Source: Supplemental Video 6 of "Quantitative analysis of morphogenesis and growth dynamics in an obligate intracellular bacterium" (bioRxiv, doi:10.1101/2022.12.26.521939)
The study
The authors develop imaging methods to measure the shape, cell cycle status and population growth of Rickettsia parkeri, a bacterium that grows only inside host cells (free in the cytoplasm), in cultured epithelial cells.

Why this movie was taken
It belongs to a plate-reader growth assay. A549 human lung epithelial cells were infected with R. parkeri carrying a plasmid for constitutive cytoplasmic TagBFP (blue; marks the bacteria, host cells are not labelled). This BFP-only strain is the comparison for a strain that also makes the division protein fusion ZapA-mNeonGreen. Single panel, BFP channel only; the matching phase-contrast movie is separate. Infection ran for 24 h before imaging began; then images every 3 h for about 55 h at 33 °C, 20× objective, each a focus-stacked projection of 10 slices with background flattening. Printed clock (h:min:s) runs from 0:00:00 to 54:00:18 and counts from imaging start. Scale bar 100 µm. The file may repeat or blend time points. No drug treatment is stated.

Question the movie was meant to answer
How does the bacterial BFP signal in the infected culture behave over time?

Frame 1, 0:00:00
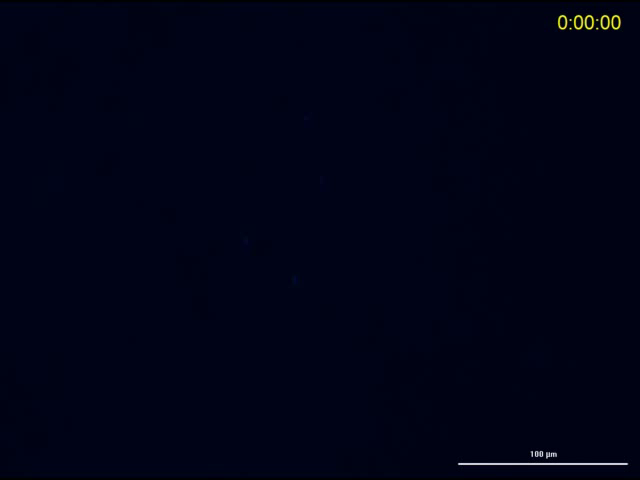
Rickettsia parkeri is living here inside a layer of A549 lung epithelial cells, which are unlabelled and so unseen. From other work, the bacterium induces its own uptake, escapes the vacuole within minutes and divides by binary fission in the cytosol. It depends on the host for many metabolites it cannot make, and it can polymerise host actin to move and push into neighbouring cells. Each rod makes TagBFP constitutively, so total signal should roughly follow bacterial biomass, provided expression and protein stability per cell hold steady. The experiment asks how that signal rises, and whether it slows or falls as host cells fill or die, giving a baseline for the strain that also carries ZapA-mNeonGreen.

At clock zero, about 24 h into infection, the bacterial load is still low: only about four faint TagBFP foci, each a few micrometres across, stand out from a dark field that probably holds many host cells. Each focus is probably one bacterium or a small cluster from an early founder, though single rods are near the limit of what this objective can resolve. Dimmer bacteria may be present below detection, so the dark areas cannot be called uninfected. One frame cannot show whether these bacteria are growing or moving.

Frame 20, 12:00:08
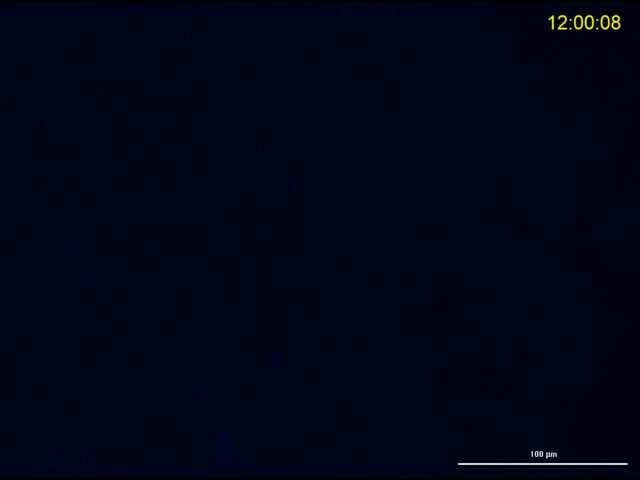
The bacterial population is still small and has produced no clear rise in TagBFP over these 12 hours: the field brightens only very slightly and almost evenly, as background would. The weak signal is now spread over perhaps eight very dim patches, mostly on one side of the field. Some are about 10 µm or more across, broader than the earlier pinpoints, which could be bacteria multiplying and dispersing within single host cells, but they barely exceed background.

From other work, spotted fever rickettsiae double over several hours to about ten, so only one to a few divisions would fit here, and such a gain from few founders could stay hidden near the detection limit. None of the four starting foci can be followed, partly because the field itself jumps by about 40 µm before 3 hours. From 3 to 9 hours, however, a mid-field pair keeps its spacing of about 45 µm and moves less than 10 µm per step, without lasting brightening, so these are probably slow or non-growing bacteria, or debris. A brighter focus at 9 hours is gone by 12. Host-cell crawling, bacterial movement and focus changes could all contribute, so a lost spot does not show bacterial death.

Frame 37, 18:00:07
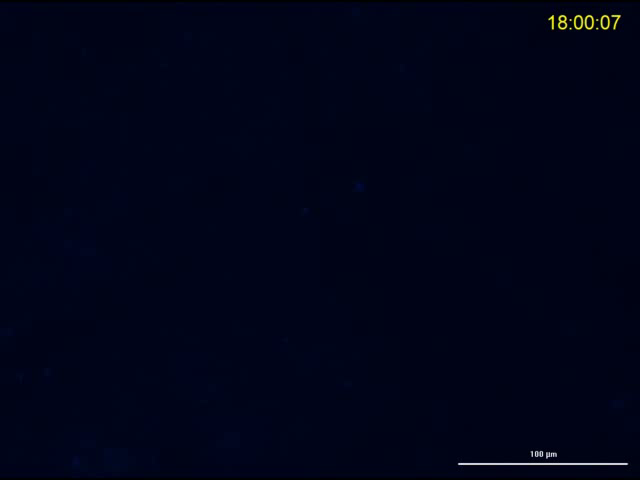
The R. parkeri population now appears to be expanding, with the first hint of a TagBFP rise at about 42 h of infection. At 12 hours roughly eight patches barely cleared background; by 18 hours there are more than a dozen foci. Faint hazes some 25 to 40 µm across have also developed on the side that already held most of the signal, building through 15 hours and persisting near the edge of the field.

That size matches one or two A549 cells, so each haze is probably a host cell, or neighbouring cells, filling with dividing bacteria spread through the cytosol and blurred together at this resolution. Spread into neighbours could contribute, but without visible host borders it cannot be told from growth within one cell. The small, sharper foci in mid-field are probably single bacteria or tight clusters; they cannot be traced to earlier spots. The gain remains close to the detection limit, so no doubling time can be read from it.

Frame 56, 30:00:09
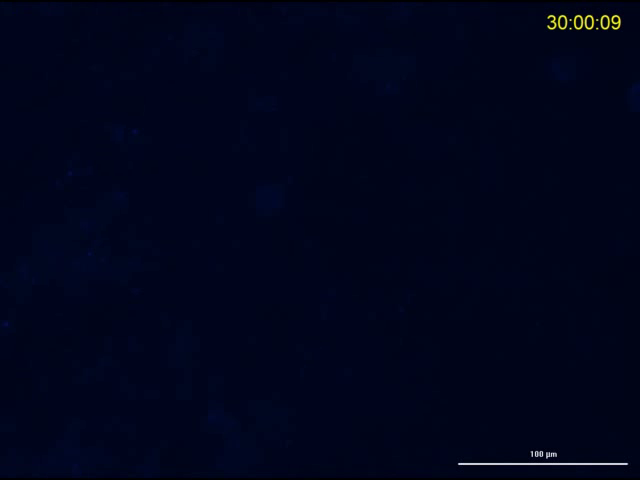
The R. parkeri population is probably still growing and now occupies more of the host layer, about 54 h into infection. The clearest evidence is the patch on the already infected side, which stays in roughly the same region while its excess over mid-field rises from about 3 to 8 intensity units between 18 and 30 hours. It widens as it brightens, from about 25 µm at 21 hours to 50–60 µm now, broader than one typical A549 cell. The matching phase-contrast movie shows a cluster of host cells rounding up at this site, so heavily infected cells may already be stressed. Faint patches 15 to 35 µm wide also appear in mid-field and on the formerly dark side, consistent with more host cells carrying bacteria.

Division within cells and actin-driven spread into neighbours could together widen the patch; newly visible patches far from it may instead be separate early infections that have only now become detectable. A few sharp foci in or near the haze are probably tight bacterial clusters, though most change position between time points. Much of the even, field-wide rise is not local bacteria: a largely cell-free gap in the host layer brightens about as much as the cells beside it. Local contrast is therefore the better guide, and it shows no plateau or loss.

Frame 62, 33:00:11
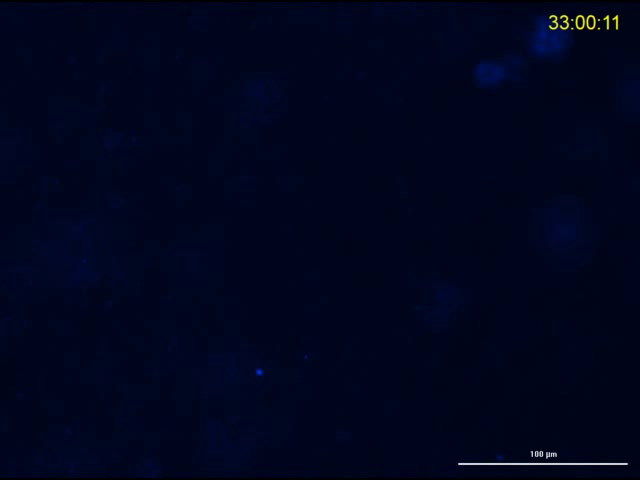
Loose, rounded host cells have probably drifted over the layer, bringing concentrated signal into view about 57 h into infection. Two compact bodies roughly 17 to 20 µm across, the size of a rounded A549 cell, now stand well above background where only a faint patch or nothing was seen 3 hours earlier. Given the doubling times noted before, division alone could not produce this jump. The matching phase-contrast movie mostly shows flat, attached cells beneath them, so floating cells that carry bacteria are likelier than cells rounding up in place. Dying host cells can also autofluoresce, so not all of this signal need be TagBFP.

A soft halo about 35 µm wide nearby also lies over attached cells and looks like a source out of focus, perhaps a cell floating above the layer; some hazes I earlier read as filling cells could be the same. The new sharp focus, about 4 µm wide, is probably a tight bacterial cluster or debris. The older infected patch, over a cluster of rounding cells, meanwhile brightens: its excess over mid-field nearly doubles since 30 hours while its area changes little, as bacteria filling the same group of cells would produce, although those cells' contraction or autofluorescence could add to it.

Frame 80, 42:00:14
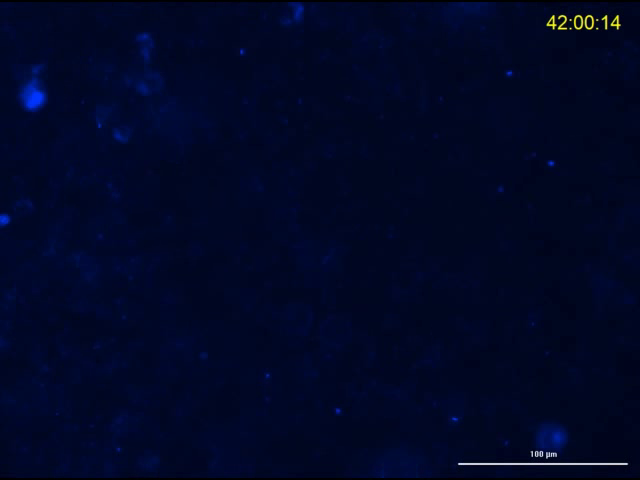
The R. parkeri population probably continues to grow by 66 h of infection, while loaded host cells detach and drift. Sharp TagBFP foci rise from about three to more than a dozen, now including the formerly sparse side, and faint mottling thickens across the infected side. Spread and division could produce these foci, as could bacteria or fragments shed by dying cells.

Both compact bodies left their 33-hour positions within 3 hours, and a blurred pair appeared elsewhere at 36 hours, over what phase contrast shows as mostly attached cells, and was gone by 39. Drifting, loose cells therefore remain likelier than cells rounding in place. The brightest body, about 14 µm wide, appears only at 42 hours, too abruptly for division alone.

Nearby crescents, present since 39 hours, flank a single rounded, phase-bright host cell in the matching phase-contrast movie, so they are probably blebs, vacuoles or fragments beside a stressed cell; bacteria crowded around a nucleus could look similar. One sharp focus stays within about 5 µm between time points from 33 hours and loses more than half of its signal by 42. A growing colony would brighten, so this is probably debris or a dead or non-growing cluster whose TagBFP is bleaching or decaying, unless it is slipping out of focus.

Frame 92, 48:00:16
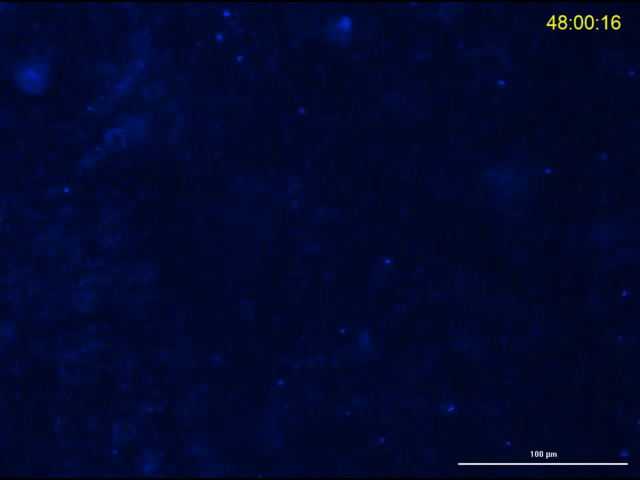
The R. parkeri population probably keeps expanding to about 72 h of infection, because TagBFP mottling thickens at each time point: first across the already infected side, then more faintly through mid-field and the sparse side. Small bright points in the field roughly double between 42 and 48 hours. Such a gradual rise in many places fits division plus spread among attached cells, although autofluorescence from stressed host cells could contribute, and the even background beneath the mottling also rises in a largely cell-free gap.

Loaded host cells keep turning over. The brightest body stays nearly in place at 45 hours, then is replaced by a dimmer, softer disc about 20 µm wide roughly 10 µm away; the cell probably lifted out of focus or lysed and released bacteria. Others leave, and a new blurred body arrives, so individual bright bodies are poor measures of growth.

Several sharp foci stay within about 10 µm, and those that can be followed mostly dim, as dead or stalled clusters or debris would. The rings near the crescents are only 8 to 13 µm across, with smaller dark centres, and fit vacuoles, blebs or shrunken nuclei in dying cells. Phase contrast supports this: the rounded cell beside them is replaced by irregular, bright debris by 48 hours.

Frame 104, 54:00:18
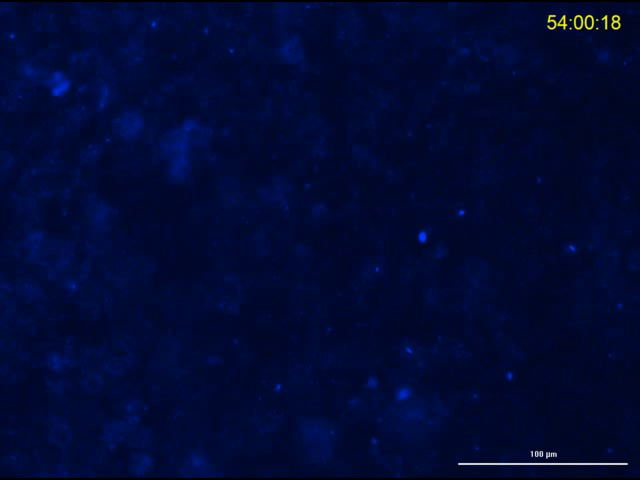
The R. parkeri population is probably still growing at about 78 h of infection, with no plateau or net loss visible by this last time point. TagBFP mottling thickens again at 51 and 54 hours, reaching through mid-field and more weakly across the formerly sparse side, as division plus spread would produce. Small bright points rise by only about a third to a half since 48 hours, after doubling in the previous 6 hours, although crowding against a brighter background also hides some. Autofluorescence from ageing or dying host cells, or bacteria released by lysis, could add to the signal.

Host turnover also continues, and the matching phase-contrast movie now shows many rounded host cells on both sides of the field. The soft disc in the infected area dims by 51 hours; by 54 a brighter, lobed body about 12 µm across lies nearby, perhaps the same cell shrinking and blebbing, or another that arrived. A ring gives way to a soft disc about 17 µm wide, as a rounded cell changing focus might. Several blurred patches and compact bodies, including one 5 to 8 µm across in mid-field, appear only at 54 hours, too abruptly for division alone.

Some persistent foci shift about 5 to 8 µm without a lasting gain and are dimmer than when first seen. Field shifts between visits are about as large, so this need not be bacterial movement, and growth is better judged from the whole field.

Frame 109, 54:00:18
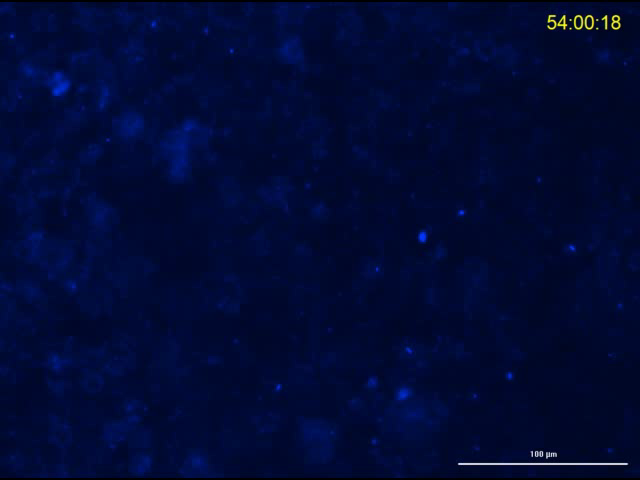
The infected culture shows no biological change here, because this is the same 54-hour time point repeated: every TagBFP focus, compact body and haze keeps its place and shape, and the slight softening of the faintest mottling is video compression, not loss of bacteria. No time passed, so the stillness is not evidence that R. parkeri growth has reached a plateau.

The last time point therefore stands as the endpoint, about 78 h after infection. Across the movie, TagBFP stayed near background for roughly the first 12 to 18 hours, then rose gradually and unevenly, strongest on the side infected early. Bacterial division plus spread through attached host cells remains the likeliest cause of the local mottling, with drifting or dying cells and autofluorescence adding signal that is not growth. A largely cell-free gap rises nearly as much as neighbouring cells, so much of the whole-field gain is diffuse background.

The whole-field excess doubles about every 9 hours up to 48 hours, but gains per visit are roughly steady from 36 hours, so it needs about 14 hours to double from 42 to 54. That could mean slowing growth, but with uncalibrated display brightness and this background it does not give a bacterial doubling time. Uninfected wells would be needed.

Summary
*Rickettsia parkeri* grows free in the cytosol of A549 cells, drawing metabolites from the host. From other work, it divides by fission and rides on polymerised host actin into neighbouring cells (PMC11796396). Each bacterium makes TagBFP, so the signal reports bacterial biomass only indirectly.

At clock zero, about 24 h into infection, only about four faint foci were visible, and the signal stayed near background through 12 h. By 18 h, foci were more numerous and faint hazes had appeared on one side. One haze widened in place from about 25 µm at 21 h to 50–60 µm at 30 h, over a cluster of host cells that phase contrast shows rounding up, and brightened further by 33 h. At 33 h, compact bodies the size of rounded host cells also appeared abruptly over mostly attached cells; they soon left, so they were probably floating, loaded or autofluorescent cells. From 42 to 54 h, mottling thickened across the infected side, then more weakly elsewhere, as bacterial division plus spread through attached cells would produce. Bright bodies kept arriving, changing and leaving, so host cells were probably detaching or dying while bacterial growth continued.

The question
The movie answers this partly. TagBFP signal stays near background for the first 12 to 18 h, rises gradually and unevenly, and is highest at the end, about 78 h after infection. The 0, 18, 33, 48 and 54 h frames show this, with the clearest gain between 33 and 54 h. No plateau or net loss is visible; the repeated 54 h frame adds no time. Whole-field excess doubles about every 9 h up to 48 h, then gains become roughly steady per visit (about 14 h to double from 42 to 54 h). This is not a bacterial doubling time: brightness is uncalibrated, and a largely cell-free gap brightens nearly as much as neighbouring cells, so much of the average is diffuse background. The early quiet period may reflect the detection limit rather than a growth lag. The companion ZapA-mNeonGreen movie follows a broadly similar course, near background until about 18 h and highest at 54 h, but one field of each strain cannot exclude a modest growth difference.

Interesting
1. Compact bodies appear and leave within 3 h from 33 h onward. The early ones lie over mostly attached cells in phase contrast, so infected host cells may be detaching and floating, carrying bacteria away and perhaps seeding new sites. Turnover of bodies is clear; their identity is moderately likely. A death dye, uninfected wells and separate focal planes would test it.

2. Several sharp foci stay within about 10 µm between time points and dim, one by more than half from 33 to 42 h, while the surrounding mottling thickens. They could be dead or non-growing bacteria whose TagBFP bleaches or decays, or debris; drifting out of focus is also possible. Confidence is low to moderate, because identity across 3 h gaps is uncertain. Faster imaging at higher magnification, with an anti-*Rickettsia* stain and a viability dye, would separate these.

3. Signal stays strongest on the side infected early, where one patch widened in place, and mottling reaches the sparse side later and more weakly. This suggests mainly local spread from early founders. A small brightness offset between the sides exists from the start, but the final difference is several times larger; uneven initial infection could still explain it. Confidence is low to moderate. A spread-defective mutant such as *sca4*, whose product eases engulfment of bacterial protrusions by neighbours (PMC11796396), with labelled host membranes and many fields, would test it.

